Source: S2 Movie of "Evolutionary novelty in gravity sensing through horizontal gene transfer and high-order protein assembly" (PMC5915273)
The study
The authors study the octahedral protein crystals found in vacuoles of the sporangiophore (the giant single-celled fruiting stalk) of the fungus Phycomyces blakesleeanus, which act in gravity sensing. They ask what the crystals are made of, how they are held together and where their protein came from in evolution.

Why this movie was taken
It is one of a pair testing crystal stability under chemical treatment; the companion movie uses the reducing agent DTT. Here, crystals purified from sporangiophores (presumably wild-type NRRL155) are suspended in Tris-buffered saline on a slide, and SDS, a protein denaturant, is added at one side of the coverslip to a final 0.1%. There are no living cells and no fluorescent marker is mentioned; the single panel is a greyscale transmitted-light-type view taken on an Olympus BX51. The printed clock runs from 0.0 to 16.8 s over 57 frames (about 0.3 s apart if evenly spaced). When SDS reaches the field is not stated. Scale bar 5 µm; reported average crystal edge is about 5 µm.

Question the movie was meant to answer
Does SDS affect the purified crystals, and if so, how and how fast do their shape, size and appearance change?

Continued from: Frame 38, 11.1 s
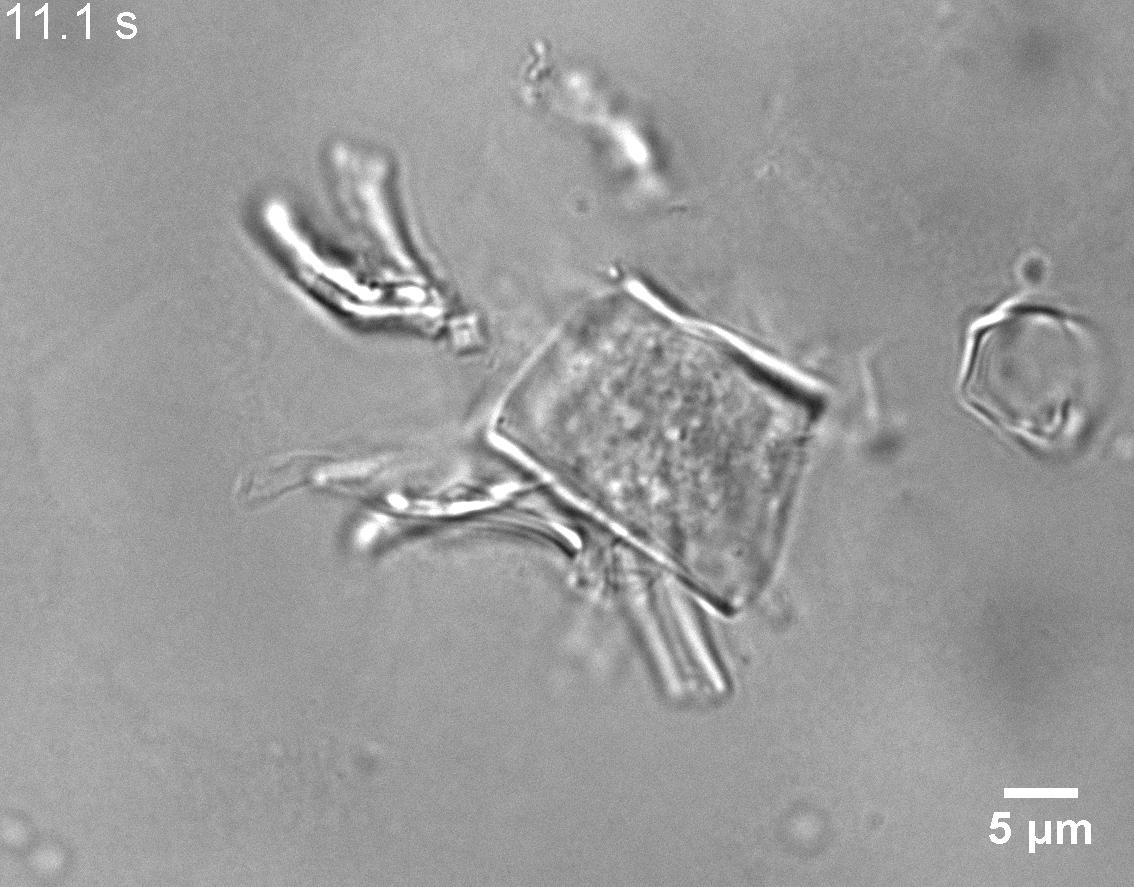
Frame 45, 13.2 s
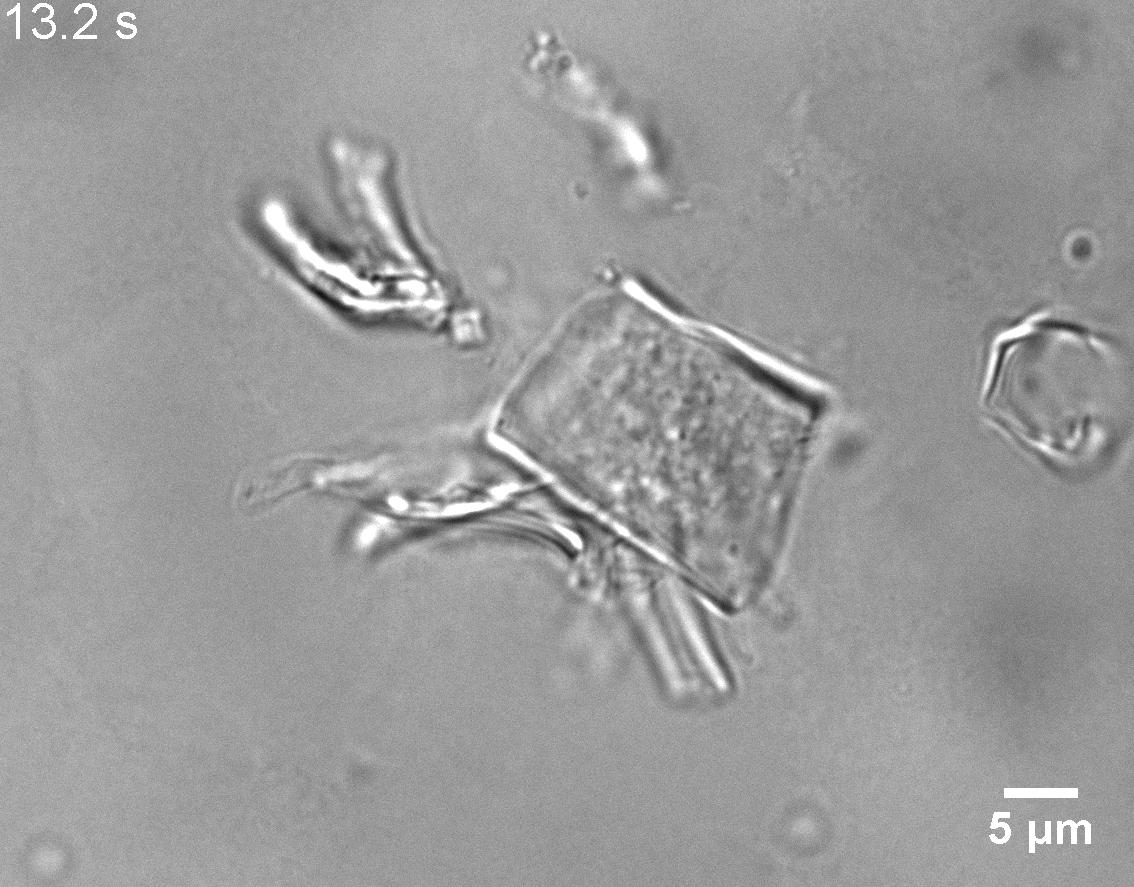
The breakdown of the crystals is nearly complete: the clump now holds mainly SDS-resistant material, and one small square body is the only compact, faceted object left. It is about 2 µm wide and keeps its right-angled corners, long after its neighbours lost theirs within one to three seconds. Its shape fits a small octahedron seen along an axis, so it is probably an unreacted crystal, perhaps shielded from detergent by the adjoining sheets; debris is possible.

The last streak from the late-reacting body fades between about 11.4 and 12.6 s, probably because its remaining unfolded protein hydrates or disperses until it bends light almost like the buffer. Its disappearance alone cannot tell a dilute crosslinked gel from free protein. Beside the lower group, however, the corner and straight edges of the swollen ghost are still faintly drawn, so at least one crystal's network has not dispersed several seconds after it lost its compact packing.

The forces moving debris are also weakening. The right-hand loop drifts outward by only about 1.5 µm, against 4 µm in the previous interval, while the sheets and central piece barely move. A dark fragment continues inward by nearly 3 µm, and a small round particle that had drifted up to the loop moves away and changes focus, so local flow or diffusion now explains the movement better than swelling.

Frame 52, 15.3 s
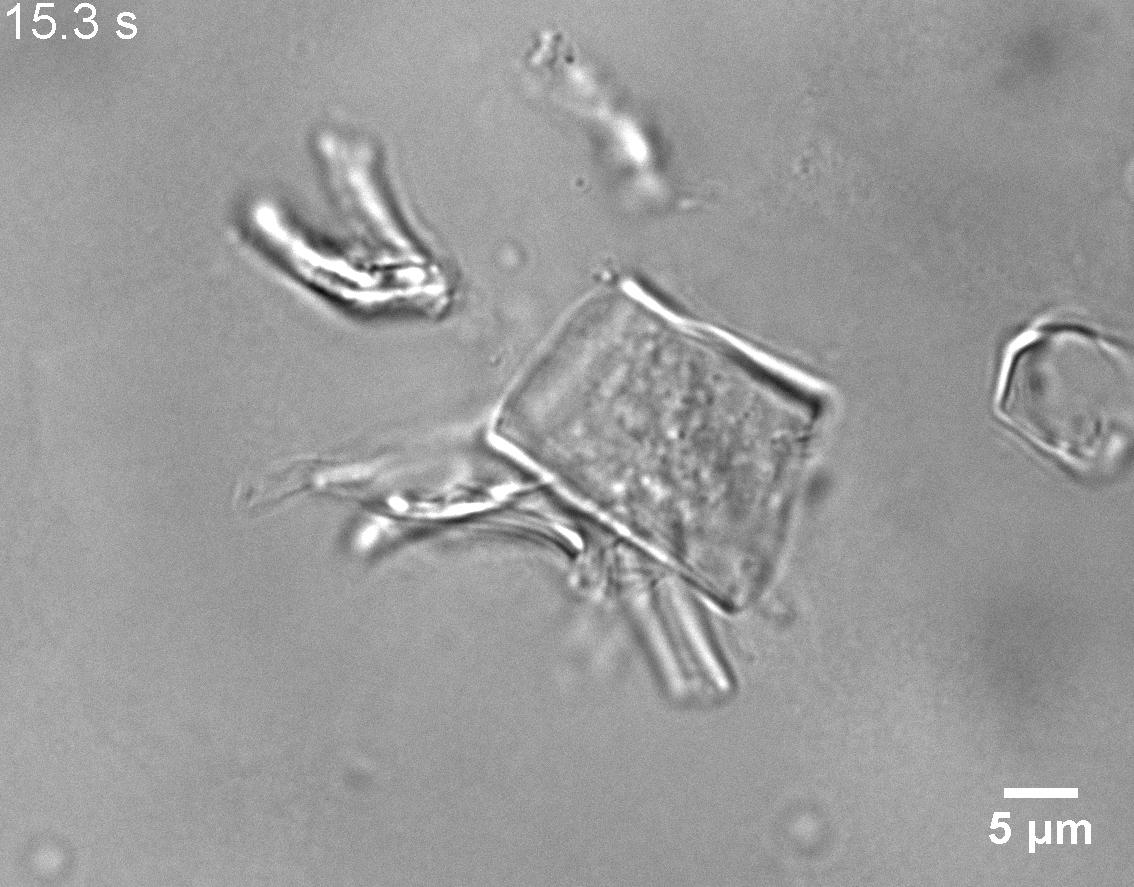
The small square body now reacts as the other crystals did, which shows that it was a late crystal and not debris. It keeps its corners until about 13.5 s and starts to soften by 13.8 s. By 14.4-14.7 s it is a pale square about 3 µm across, up from roughly 2 µm, and by 15.3 s it has almost vanished. Broadening while fading fits SDS-unfolded protein taking up water, though the remnant becomes too faint to show whether a network survives.

A long delay followed by collapse within about 1.5 s suggests that the lattice gives way cooperatively once enough SDS binds. Small size should favour fast entry, so the delay probably reflects shielding by the adjoining sheets or local depletion of detergent by neighbouring protein; a more resistant crystal is possible.

The sheets beside it shift away by about half a micrometre, perhaps released or pushed by the crystal. The ghost beside the lower group still shows its faint straight edges, so that gel outlasts the collapse of the last compact crystal. The granular central piece and its strips remain unchanged, as resistant wall material might.

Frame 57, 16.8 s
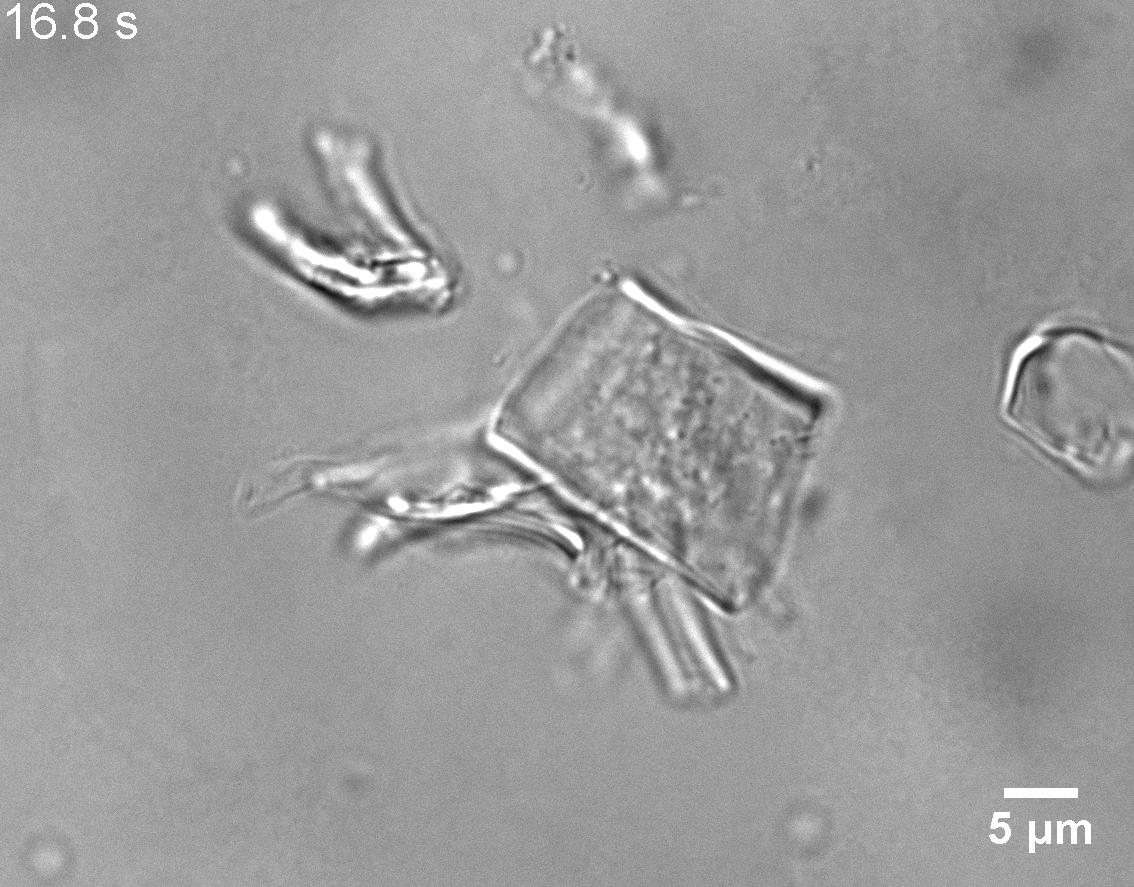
The reaction has run out of compact crystal, but not all the protein has gone. No dense faceted body remains, and the small late square does not reappear, so its loss was not a passing change of focus. The ghost beside the lower group, however, still keeps a faint corner and straight edges, about 10 s after it had swollen to more than twice a crystal's width. Gel that stays bounded this long has probably reached a balance between water uptake and surviving links, and is not in the process of dissolving.

The right-hand loop drifts only about 0.5 µm, and the granular central piece, strips and sheets keep their form, consistent with SDS-resistant, noncrystalline material.

Across the movie, crystals fail at different times between about 2 and 15 s, but each loses its contrast within roughly one to three seconds, as expected if detergent arrival varies and the lattice then gives way cooperatively. Noncovalent contacts are therefore probably essential for compact packing, while other links outlast it.

A faint cluster of fine specks between the upper cap and the loop stays loosely together, perhaps held in invisible gel, though debris on the glass would look similar. Whether other crystals dissolved or became equally faint gels remains open, and disulfides are a candidate link that this movie cannot test.

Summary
In the living sporangiophore, dense vacuolar crystals sediment and help the stalk sense gravity. Here purified crystals meet SDS, which unfolds protein and breaks noncovalent contacts. At 0.0 s their facets show an intact, ordered lattice. From about 2 s the outer-left crystals soften, and by 3.6 s their fading faces are already advancing into the buffer, as expected if detergent spreads from that side and the crystals swell. By 5.4-6.3 s two of them are faint, closed ghosts about 12-13 µm across, from crystals of about 5 µm. One then breaks loose and drifts out of the field as a cohesive body by 7.5 s. The other stays, keeps straight edges and a corner, and is still faintly outlined at 16.8 s. Most compact crystals are gone by 7.5 s. One near the upper strip fades at 8-9 s, and a small square holds out until about 13.5 s, then broadens and disappears by about 15.3 s. At 16.8 s the clump itself holds only noncrystalline material, probably wall or membrane remnants. Each crystal loses contrast within roughly one to three seconds, although starting times differ widely.

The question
The movie answers this largely. SDS makes the crystals swell to more than twice their width and lose their refractive contrast: compare 0.0 s with 6.3, 7.5 and 16.8 s. Individual crystals change within about 1-3 s and the whole clump within about 15 s, but unknown SDS arrival prevents true reaction times. Swelling rests on at least four crystals: the two ghosts, the lowest crystal's spreading rim at 4-6 s, and the late square's growth from about 2 to 3 µm. Noncovalent contacts are therefore probably needed for compact packing. At least one crystal persists as a bounded gel for about 10 s after swelling, so simple dissolution is not the rule, though the fate of the fainter ones is unresolved. No buffer-only control is shown. In the companion DTT movie, crystals also swell with their corners kept but then break into grains that wash away, which makes disulfides a plausible candidate for the links that survive SDS; this movie does not test them.

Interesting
1. A swollen ghost stops growing visibly at about twice a crystal's width and keeps a corner and straight edges to the end. Links that resist SDS, perhaps disulfides, may hold the network after its compact packing fails. I am confident of swelling and of this gel's persistence, but unsure of the links. Fluorescently labelled crystals could be followed in SDS, then washed or treated with DTT, to see whether the gel persists, shrinks or dissolves.

2. The small square stays sharp for about 13 s, then collapses within about 2 s. The lattice may yield cooperatively above a threshold of bound SDS, or neighbouring material may have shielded it. The delay is clear, its cause uncertain. Isolated crystals of known size in a flow cell, with a dye marking SDS arrival, would separate these.

3. The lowest crystal shows a pale rim spreading outward around a shrinking dark core at 4-5 s. Swelling may advance inward from the surface as SDS penetrates. I have low to moderate confidence, because a solid seen in projection can mimic a core. Optical sections of a labelled crystal would show whether a front moves inward and how fast.

